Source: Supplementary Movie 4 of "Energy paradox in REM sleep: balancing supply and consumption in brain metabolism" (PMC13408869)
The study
The authors image the cortex of living, head-fixed mice through the intact skull by wide-field fluorescence during natural sleep and waking, following blood volume, astrocytic pyruvate and neuronal ATP.

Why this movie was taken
It follows blood volume and pyruvate together in one Mlc1-tTA::tetO-PYRS mouse, whose astrocytes express a CFP/YFP FRET pyruvate sensor. No drug is mentioned. Left map: left hemisphere, inverted directly excited YFP (idYFP, ΔF/F), insensitive to pyruvate; blood absorbs light, so higher idYFP means more blood volume. Second map: astrocytic pyruvate, from the difference between directly excited and FRET-excited YFP, corrected for blood volume and pH. Grey lines are atlas region borders; RSC is retrosplenial cortex. No map colour bar is printed; red probably means above and blue below baseline. Upper right: pyruvate (%) against idYFP (%) in RSC; the red dot appears to be the current value. Lower right: ECoG spectrum, ECoG and EMG, with an apparent red time cursor and a 100 s bar. The top label gives the state (NREM, REM or WAKE). Each signal was acquired at 2 Hz; playback speed is not stated.

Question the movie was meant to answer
Do blood volume and astrocytic pyruvate change with sleep-wake state, and if so where, when and in what relation to each other?

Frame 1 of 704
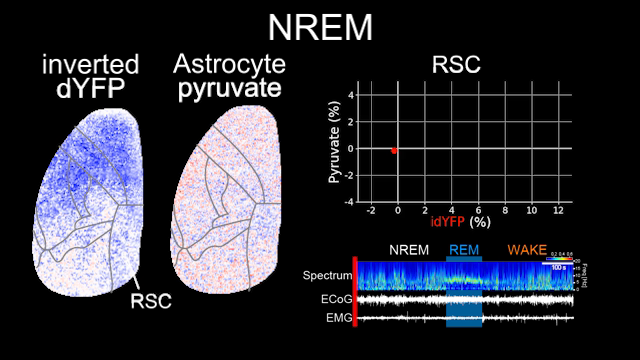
The system is the dorsal cortex of a naturally sleeping mouse, where neurons, astrocytes and blood vessels share one energy supply. Astrocytes wrap vessels with their endfeet, take up glucose and break it down by glycolysis to pyruvate, which mitochondria oxidise or which is interconverted with lactate. Astrocytic pyruvate is therefore a balance of production, use and exchange, not a direct measure of glycolytic rate. Arterioles, meanwhile, adjust blood volume to neuronal activity and to neuromodulators such as noradrenaline, which fall and rise with sleep state. The recording asks whether these two responses move together, as the mouse goes from NREM through REM, with its narrow theta-range ECoG band, to waking.

The mouse is now in NREM sleep, and the retrosplenial cortex sits close to baseline for both, with idYFP about -0.3% and pyruvate about -0.2%. Blood volume is not uniform, though: frontal and anterior sensorimotor cortex holds roughly 1% less blood than baseline, a small deficit that the map's steep scale below zero makes look large, while posterior cortex is near baseline. Astrocytic pyruvate shows no matching front-to-back pattern, only scatter and a weak gradient, slightly high anterolaterally and slightly low medially, too faint to trust in one frame. The anterior vessels are probably in a constricted phase of the slow tone fluctuations known from NREM in other work, but one frame cannot show that.

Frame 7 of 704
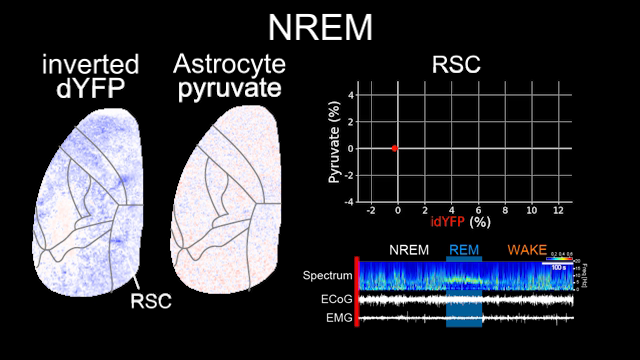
The cortex stays in NREM, and its anterior vessels appear to be refilling. The frontal and sensorimotor blood-volume deficit weakens early in the interval, leaving a shallow deficit spread across much of the hemisphere, including RSC, while a lateral sensory patch sits slightly above baseline. By the 100 s bar, this takes roughly 6 s, slow enough for arteriolar smooth muscle to relax. That fits the tone fluctuation guessed at earlier but does not establish it, because pixel scatter drops in both maps together, so temporal averaging at the start of the recording could account for part of the fading.

Astrocytic pyruvate does not follow the anterior blood-volume change. RSC remains near baseline, with idYFP about -0.2% and pyruvate about 0%, a shift too small to call a response. Astrocytes are probably keeping pyruvate supply and removal nearly balanced, although a slower pyruvate response could not be excluded over so short a time.

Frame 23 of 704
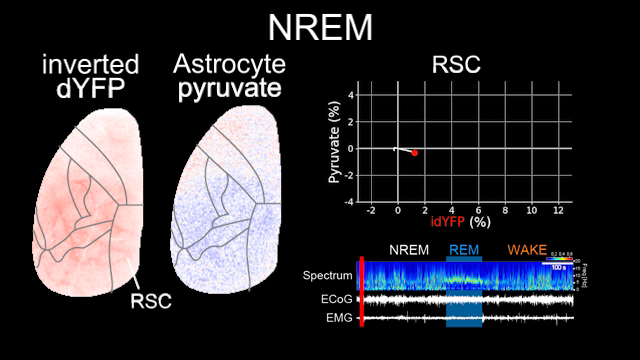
The cortical vessels fill across the hemisphere while the mouse stays in NREM, and the filling runs from front to back. Frontal cortex gains blood first while the posterior deficit briefly deepens. Sensory and posterior cortex then refill and overtake it, the lateral sensory area early and strongly. RSC idYFP climbs from about -0.2% to 1.2% in roughly 16 s, with most of the rise in the last 5 s or so. Averaging cannot explain this reversal, which strengthens the case for slow vessel-tone fluctuation. Arterioles are probably dilating; in other work, dips in noradrenaline during NREM permit this, but noradrenaline is not measured here.

Astrocytic pyruvate now drifts the opposite way, to about -0.3% in RSC, with the fall concentrated in central and posterior cortex and frontal cortex near baseline. Astrocytes may be making less pyruvate, or oxidising or exporting more. Because the small dip coincides with the strongest filling, imperfect blood-volume correction remains possible.

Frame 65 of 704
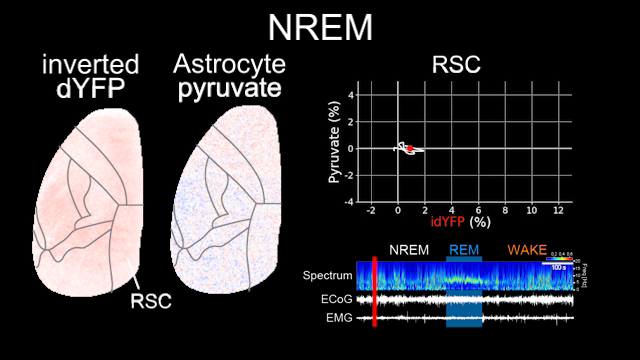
The retrosplenial vessels go through another cycle while the mouse stays in NREM, and astrocytic pyruvate moves roughly opposite to blood volume. Over about 40 s, RSC idYFP drains from 1.2% to near 0.1%, refills to 1.9%, drains again to 0.5%, then starts to recover, reaching 0.9%. Pyruvate first falls to about -0.4% just after the filling peak, rises to 0.4% a few seconds before the blood-volume low, dips to about -0.2% during refilling, peaks weakly at 0.2% at the second low, then returns to baseline. Filling peaks 30 s apart fit slow vasomotion, probably tied to the noradrenaline fluctuations known from NREM in other work.

The pyruvate rise moves across the cortex, from anterolateral areas to central and medial ones, while the deepest blood deficit lies in posterolateral sensory cortex. This mismatch, and the looping rather than single-line RSC path, weaken the idea that leftover blood signal explains everything, though it could still contribute. Astrocytes may briefly speed up glycolysis as arousal tone rises, but slower pyruvate use or export would look the same.

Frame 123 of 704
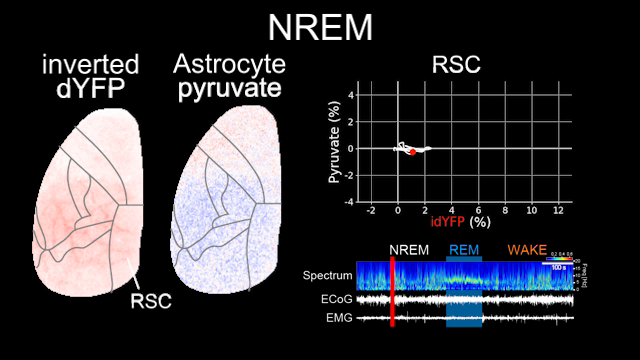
The cortical vessels complete a larger fill-and-drain cycle during continued NREM, and this time the front does not lead the filling. Over about 60 s, sensory, posterior and retrosplenial cortex fill first while frontal cortex stays flat for several seconds and then follows. Draining does begin anteriorly: anterior and lateral sensory areas drop below baseline first, and the deficit moves to central and posterior cortex as the front recovers. RSC idYFP reaches about 2.5%, falls to 0.2% within roughly 14 s, dips just below baseline, then climbs to 1.1%. The fast fall suggests active arteriolar constriction, probably as noradrenaline rises, with dilation following as it wanes.

Astrocytic pyruvate in RSC stays near zero at both the blood-volume peak and trough, so the opposite relation noted earlier is not consistent across cycles. Simple leftover blood signal therefore explains it poorly. RSC pyruvate instead dips to about -0.3% during each filling, most clearly across central and posterior cortex, and rises to about 0.8% only in anterolateral cortex as blood drains. Astrocytes may be slowing glycolysis during the fillings, or oxidising or exporting more pyruvate, with a brief local burst during the drain.

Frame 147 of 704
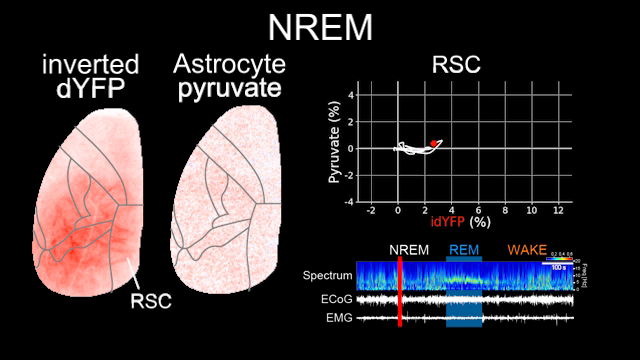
The cortex reaches its largest filling so far, still in NREM, and this time astrocytic pyruvate rises with blood volume. Over roughly 24 s, RSC idYFP climbs from 1.1% to about 3.3%, then slips to 2.6%. Lateral and posterior sensory areas fill most, and frontal cortex drains early as the peak passes. Pyruvate lags: it stays near -0.3% through the first rapid filling, then climbs to about 0.6% and eases only slightly, to 0.4%. The rise starts patchily, strengthens in posterior and medial cortex, and reaches frontal cortex last, as blood volume there is falling.

The inverse relation seen earlier is therefore not a fixed coupling, and the reversal of sign also argues against a constant blood-correction error. Vessels probably dilate first, perhaps as noradrenaline wanes, and astrocytes then make pyruvate faster than they remove it. Increased neuronal demand could drive both, but slower oxidation or pyruvate gained from lactate would also fit.

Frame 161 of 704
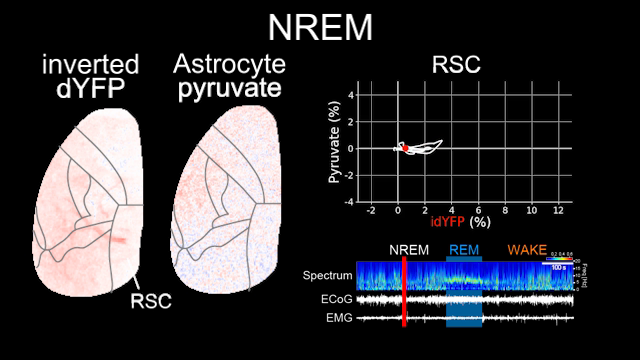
The cortical vessels drain from their large filling while the mouse stays in NREM, and astrocytic pyruvate falls back with them in RSC. Over about 14 s, RSC idYFP drops from 2.6% to 0.5%, fastest at the end, as the posterior and lateral sensory surplus fades. A short blood-rich band remains near the midline, probably a larger vessel. Arterioles are probably regaining tone; at its steepest, about 0.25% per second, this drain matches the earlier fast fall. A brief EMG burst at about this time suggests that a microarousal, with its noradrenaline rise, drives it.

RSC pyruvate holds near 0.4% during the first part of the drainage, then declines to about zero. The same blood volume therefore carries more pyruvate during draining than during the preceding filling, consistent with a delayed metabolic response: astrocytes may still be clearing pyruvate through oxidation or export after the vessels begin to empty.

The decline starts laterally, while medial cortex stays slightly raised. By the end, pyruvate is rising again in anterolateral cortex while posterior cortex dips slightly. This resembles the start of the earlier anterolateral-to-medial rise, so a new cycle may be beginning, perhaps as noradrenergic tone increases.

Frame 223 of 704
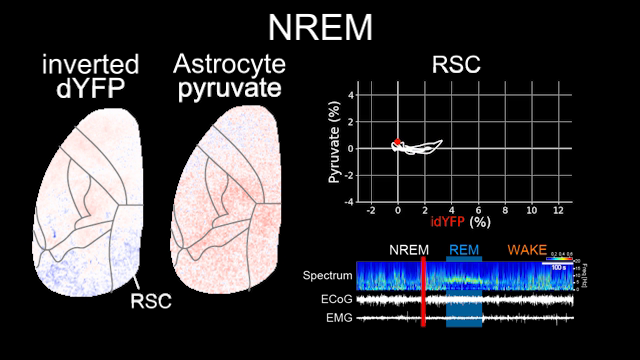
The cortical vessels constrict to their deepest shared low so far, refill in two steps and then drain again, all within NREM. Over about 10 s, the hemisphere falls below baseline, by about 1% in sensory cortex and 0.4% in RSC. The low lasts roughly 30 s. Central sensory cortex and a frontal strip recover first, posterior cortex and RSC last; sensory and posterior cortex then fill most while anterolateral cortex stays slightly low. RSC peaks near 0.9% and returns to zero within 10 s, next to another brief EMG burst, so a microarousal probably constricts the arterioles. The midline vessel stays blood-rich as tissue empties, then is blood-poor as tissue refills, suggesting a delayed response, perhaps of a draining vein.

Astrocytic pyruvate answers the constriction first in anterolateral cortex, where it reaches about 1.1%, but only a weak remnant of about 0.15% arrives in RSC. As the low ends, a second rise, centred on lateral, central and medial cortex, lifts RSC to 0.4% before blood returns there. Pyruvate dips slightly during refilling, then climbs to about 0.5% as blood drains. Rises during both steady and falling blood volume argue against simple blood leftover. Astrocytes may be speeding glycolysis during brief noradrenaline rises, though slower oxidation or export could also raise pyruvate.

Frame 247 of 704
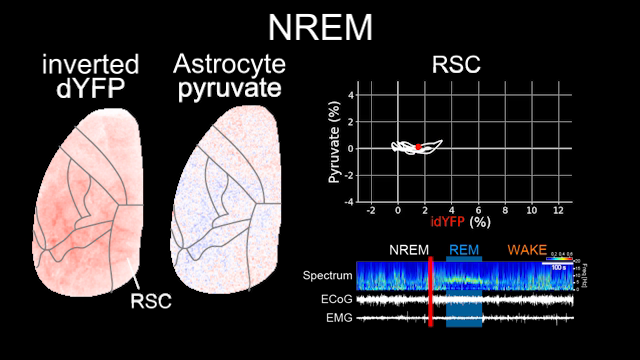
The cortical vessels fill, drain and start filling again within about 24 s of continued NREM, a quicker rhythm than the roughly 30 s cycles seen earlier. Central and anterolateral cortex begins to fill while posterior cortex is still slightly below baseline; lateral sensory cortex then fills most. RSC idYFP goes from about 0 to 1.4%, back to 0.3%, then up to 1.5%, with lateral and posterior areas again holding more blood than frontal cortex. Arteriolar tone is probably swinging with short arousal-related changes in noradrenaline, although the mouse does not leave NREM.

Astrocytic pyruvate mirrors blood volume closely this time. In RSC it falls from about 0.5% to just below zero, recovers to 0.4%, then falls to 0.1%, with the dip passing from lateral to posterior and medial cortex. Astrocytes may alternately slow and speed glycolysis, or change pyruvate oxidation or export. An inverse leftover blood signal would look like this, but so would a response that follows blood volume by about half of this short cycle, some 8 to 10 s. The earlier joint rise, with pyruvate lagging, fits the delayed response better than a fixed error.

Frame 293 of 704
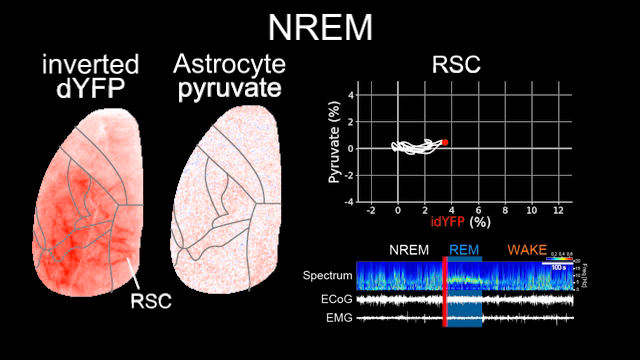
The cortical vessels stop draining to baseline and hold a raised blood volume as NREM approaches its end. Over about 46 s, RSC idYFP rises from 1.5% to about 2.5%, ripples between roughly 2.0 and 2.5% every 13 s or so, then climbs within the last 8 s to about 3.5%, slightly above the earlier peak. Frontal cortex drains partway through, while posterior cortex keeps its surplus; the final filling is strongest in lateral sensory and posterior areas. Arterioles are probably relaxing more persistently. In other work, noradrenaline begins to fall about 40 s before REM [PMC9099715], and the cursor has reached the REM boundary, although the label remains NREM.

Astrocytic pyruvate no longer mirrors blood volume. In RSC it rises to about 0.4% after the first filling, reaches 0.65% on the plateau, falls to 0.2%, then rises to about 0.45% with the final surge. The plateau rise passes from anterolateral to medial and posterior cortex while RSC blood volume changes by only about 0.5%, so leftover blood signal explains it poorly. Astrocytes may be briefly making pyruvate faster, or removing it more slowly.

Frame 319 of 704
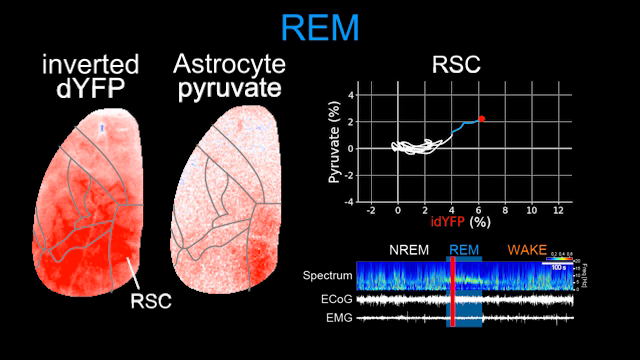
The cortex crosses from NREM into REM, and the vessels and astrocytes of RSC both leave the range they kept throughout NREM. Over about 26 s, RSC idYFP climbs from 3.5% to 6.2%, while pyruvate rises from 0.5% to 2.2%, over three times its earlier peak. Pyruvate is already climbing before the label changes and keeps rising while blood volume pauses near 4% at the transition; later its rise slows as filling accelerates.

Blood fills lateral sensory and posterior cortex strongly, but the pyruvate surplus, diffuse at first, concentrates in posteromedial cortex, especially RSC. This mismatch makes leftover blood signal an unlikely main cause.

In other work, noradrenaline is very low in REM, so it probably does not drive this pyruvate rise. Theta-linked activity in RSC, which is tightly connected with the hippocampus, may instead raise local demand and astrocytic glycolysis, while low noradrenaline and high acetylcholine favour dilation. Slower oxidation or lactate uptake could also raise pyruvate.

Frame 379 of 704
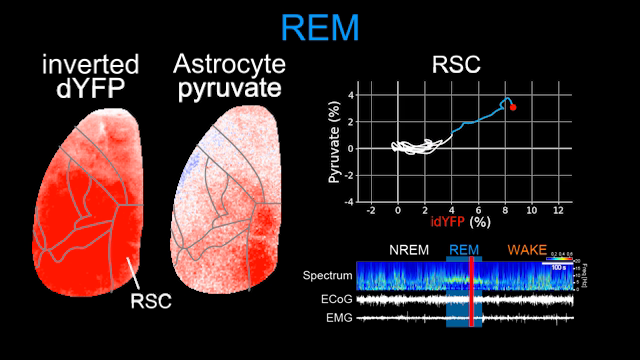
REM sleep now holds RSC in a new, high state for both blood and pyruvate. Over about 60 s, RSC idYFP climbs from 6.2% to about 8.6%, fast at first and then levelling off, so the arterioles have probably neared full dilation for this state. Blood fills nearly all sensory and posterior cortex, where the map saturates and hides further differences, while frontal cortex stays less filled.

Astrocytic pyruvate in RSC reaches 3% as filling slows, surges to about 3.8% with a brief spread through central and posterior cortex, then settles near 3.1% although blood volume does not fall. Pyruvate stays concentrated along RSC, now including its anterior part, whereas anterolateral cortex dips slightly below baseline despite holding extra blood. Leftover blood signal would not readily produce these opposite signs.

RSC neurons, probably driven by theta-linked input, may sustain local astrocytic glycolysis; a phasic REM burst could explain the surge. Pyruvate oxidation or export may then catch up with production.

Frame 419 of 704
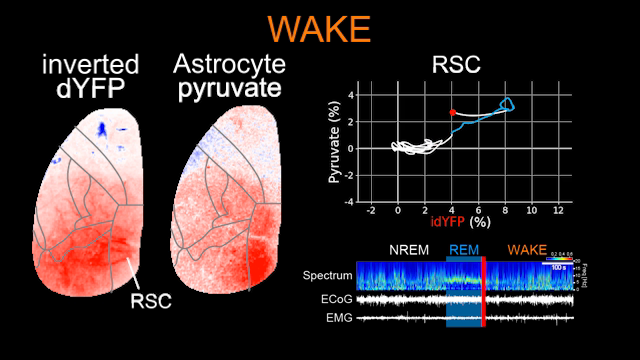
The cortex wakes, and its vessels and astrocytes part ways. For the rest of REM, about 25 s, RSC holds a plateau near 8 to 8.6% idYFP and 3% pyruvate, so supply and removal are nearly balanced. Once the label turns to WAKE, RSC idYFP halves to about 4.1% in roughly 13 s. Frontal cortex drains first, with small spots there below baseline, while posterior cortex keeps a surplus. Arterioles are probably constricting as noradrenaline surges and REM's dilating drive ends.

Astrocytic pyruvate in RSC only dips to about 2.5%, then recovers to 2.7% as blood keeps draining, and the surplus strengthens in posterior RSC and spreads through central and posterior cortex. At this same blood volume on entering REM, pyruvate was only about 1%, so leftover blood signal cannot readily explain it. Astrocytes may be clearing REM pyruvate slowly, while noradrenaline, which stimulates astrocytic glycogen breakdown and glycolysis in other work, adds new production.

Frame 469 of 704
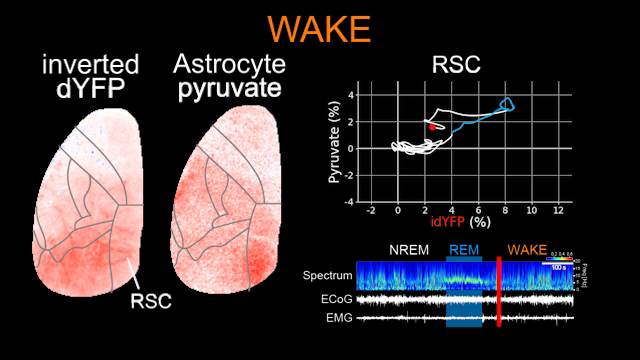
The waking cortex lets REM's blood surplus go faster than its pyruvate. Over about 50 s, RSC idYFP drains from 4.1% to about 2%, back inside its NREM range, then refills to about 3.5% and eases to 2.6%. Pyruvate first rises to 2.9%, with the surplus reaching anterolateral cortex, drops quickly to 2.1%, then declines slowly to about 1.6%. At these blood volumes in NREM, RSC pyruvate stayed mostly within about 0.6% of baseline, so the astrocytes carry a real metabolic remnant, longest in posterior RSC where the REM rise was strongest.

The early widespread peak fits a brief noradrenaline-driven burst of glycolysis on waking; oxidation or export then probably outpaces production.

Vessel tone also swings again: sensorimotor cortex dips below baseline, then the whole hemisphere refills, with lateral pyruvate falling to about baseline before rising anterolaterally as blood drains. This resembles the inverse NREM cycles, probably fluctuating arousal, though leftover blood signal could contribute to these smaller swings.

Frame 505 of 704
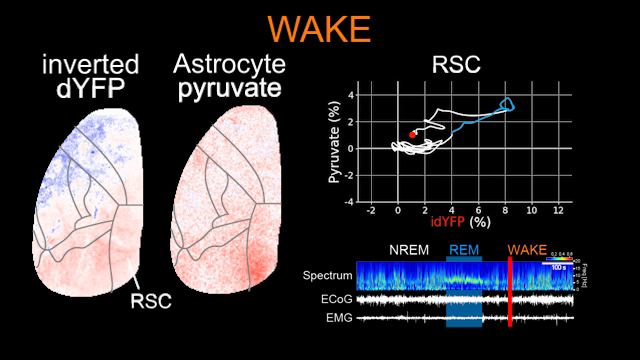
The waking cortex keeps clearing its REM-associated blood and pyruvate, but RSC astrocytes remain clearly above their NREM pyruvate level. Over about 36 s, RSC idYFP drops from 2.6% to 1.4% within the first 12 s, then eases to about 1.1%, well inside its NREM range. Pyruvate falls from 1.6% to about 1%, whereas at this blood volume in NREM it lay near zero. Roughly 100 s after waking, posterior RSC still holds the strongest surplus. Slow oxidation or export probably leaves this remnant, though ongoing waking glycolysis could help sustain it.

Along the way RSC pyruvate dips to 1%, recovers to 1.3% and declines again while RSC blood volume barely changes, so leftover blood signal is a poor explanation for that small swing.

Frontal and anterolateral vessels drop below baseline, nearly recover, then drop again, while posterior cortex keeps a mild surplus. Fluctuating arousal and noradrenaline probably constrict the anterior arterioles most.

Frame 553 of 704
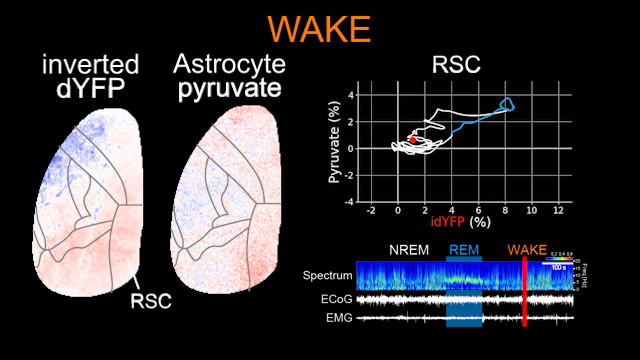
The RSC astrocytes clear most of their remaining REM-associated pyruvate, and the waking cortex now reaches the upper edge of its NREM range. Over about 48 s, RSC pyruvate falls from 1% to about 0.65%, more slowly than before, while idYFP starts and ends near 1.1%. The posterior RSC surplus fades but remains visible roughly 150 s after waking. This slowing decline suggests that oxidation or export is returning pyruvate toward balance with production, though waking glycolysis could still support the remnant.

The vessels go through another cycle meanwhile. The blood deficit shifts from frontal to central sensory cortex, the whole hemisphere refills within about 8 s, with RSC idYFP reaching 2%, and anterolateral cortex then drains again first. Pyruvate dips laterally during refilling and rises diffusely as blood drains. This inverse pattern probably reflects fluctuating noradrenergic tone, but leftover blood signal could contribute to such small swings; it cannot readily explain the lower RSC pyruvate at unchanged blood volume.

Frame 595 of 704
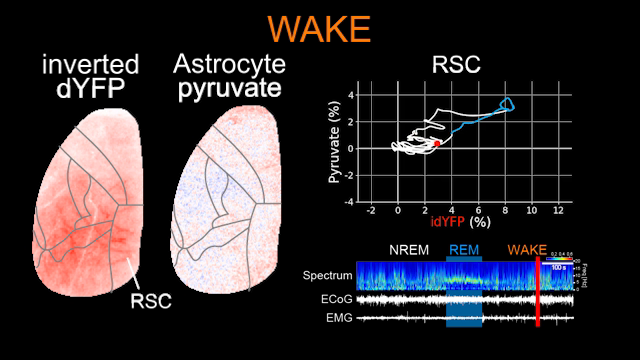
The waking cortex refills and keeps a raised blood volume, while RSC astrocytes return to their NREM pyruvate range. Over about 42 s, the frontal deficit clears and the whole hemisphere fills, most strongly in lateral sensory and posterior cortex. RSC idYFP jumps from 0.7% to 3% within about 10 s, eases to 2.5%, peaks again at 3.2%, drains only to 2.2%, then returns to 2.9%. The shallow drains resemble the plateau before REM. The filling roughly coincides with the start of a stretch of stronger slow ECoG activity, so the mouse is probably drowsy and arterioles are relaxing as noradrenaline wanes, although the label remains WAKE.

Lateral and central pyruvate dips during the rapid filling. RSC pyruvate also swings against blood volume, from about 0.9% to 0.55% on the first filling, back to 0.8%, to 0.5% around the second filling, then to 0.35% as the vessels fill a third time. Leftover blood signal could contribute to these swings. The decline is clearer from swing to swing, since each later peak is lower. About 190 s after waking, only a faint posteromedial surplus remains: oxidation or export has probably cleared most of the REM remnant, helped perhaps by slower glycolysis.

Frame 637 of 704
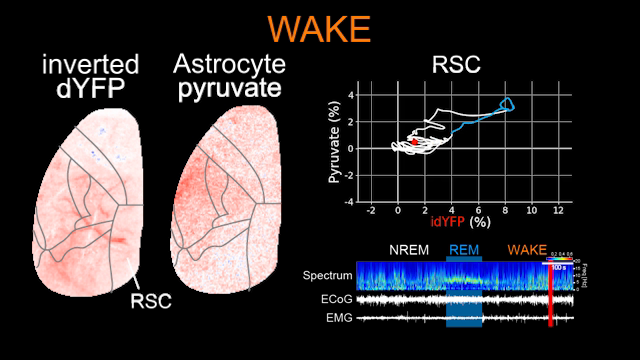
The cortex holds its vessels open through the drowsy-looking stretch, then constricts them abruptly while astrocytes raise pyruvate anterolaterally. Over about 35 s, RSC idYFP climbs slowly from 3% to 3.7% and eases to 3.3%, with lateral sensory cortex filling most. RSC then drops to about 1.2% within the last 7 s or so, as the cursor reaches the end of the stronger slow ECoG activity. This fits a renewed arousal with rising noradrenaline constricting arterioles, although the label stays WAKE throughout.

RSC approaches the blood and pyruvate levels it had just before REM but turns back: pyruvate reaches only about 0.65% and is still near 0.45% after the drain. Anterolateral cortex instead gains a strong surplus, probably from noradrenaline-stimulated glycolysis, though slower oxidation or export would look similar. Leftover blood signal could contribute during the drain, but the lateral pyruvate dip faded earlier while blood there was still rising, which a fixed inverse error would not produce.

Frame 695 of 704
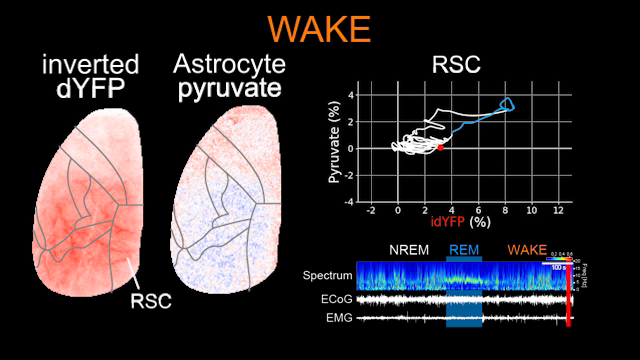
The waking cortex returns to NREM-like vessel swings, and RSC astrocytes show a second, wider pyruvate wave before falling to baseline. Over about 58 s, the constriction deepens until sensory cortex falls slightly below baseline while the midline vessel stays blood-rich, again fitting a vein that empties late. RSC idYFP partly refills to 1.8%, drains to 0.4% with the front leading, and recovers to about 1%. Finally it jumps from 0.7% to 3.2% within about 10 s, most strongly in sensory and posterior cortex, probably as noradrenaline wanes and arterioles relax.

The anterolateral pyruvate surplus fades while blood there is still falling, which a fixed inverse blood error would not produce; that burst of astrocytic glycolysis was probably brief. During the second drain, shortly after a brief EMG burst, a new rise starts anterolaterally, at about 1.3%, and spreads within about 5 s across central and medial cortex, lifting RSC from 0.1% to 0.9%. Astrocytes probably answer a renewed noradrenaline rise, though slower oxidation or export would look similar. RSC pyruvate falls back to 0.3% within about 10 s while blood volume hardly changes, then to 0.1% during the final refill, where leftover blood signal could contribute. At similar blood volume just before REM it was about 0.45%, so blood volume alone does not set astrocytic pyruvate.

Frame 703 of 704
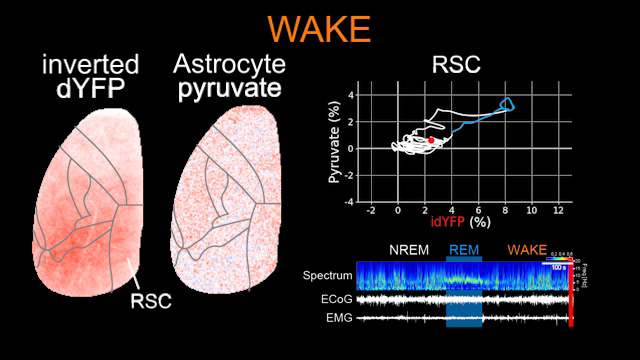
The waking cortex passes its filling peak, and astrocytic pyruvate rebounds as the vessels begin to drain. Over about 8 s, RSC idYFP holds near 3.2% and then slips to 2.5%, while pyruvate climbs from about 0.1% to 0.6%. The central and posterior pyruvate dip fades first, giving way to a diffuse rise, while posterior and lateral sensory cortex keep the most blood. Much of the RSC rise comes before blood volume falls appreciably, so leftover blood signal cannot explain all of it. Astrocytes are probably making pyruvate faster, or removing it more slowly, as arousal tone returns; the coarser final scatter probably reflects averaging at the recording's end.

The near-zero pyruvate was thus the trough of a swing, as in the earlier fillings. RSC ends at the upper edge of its NREM range, so in this mouse only REM combined a large, sustained rise in blood and RSC pyruvate, with pyruvate outlasting blood into waking.

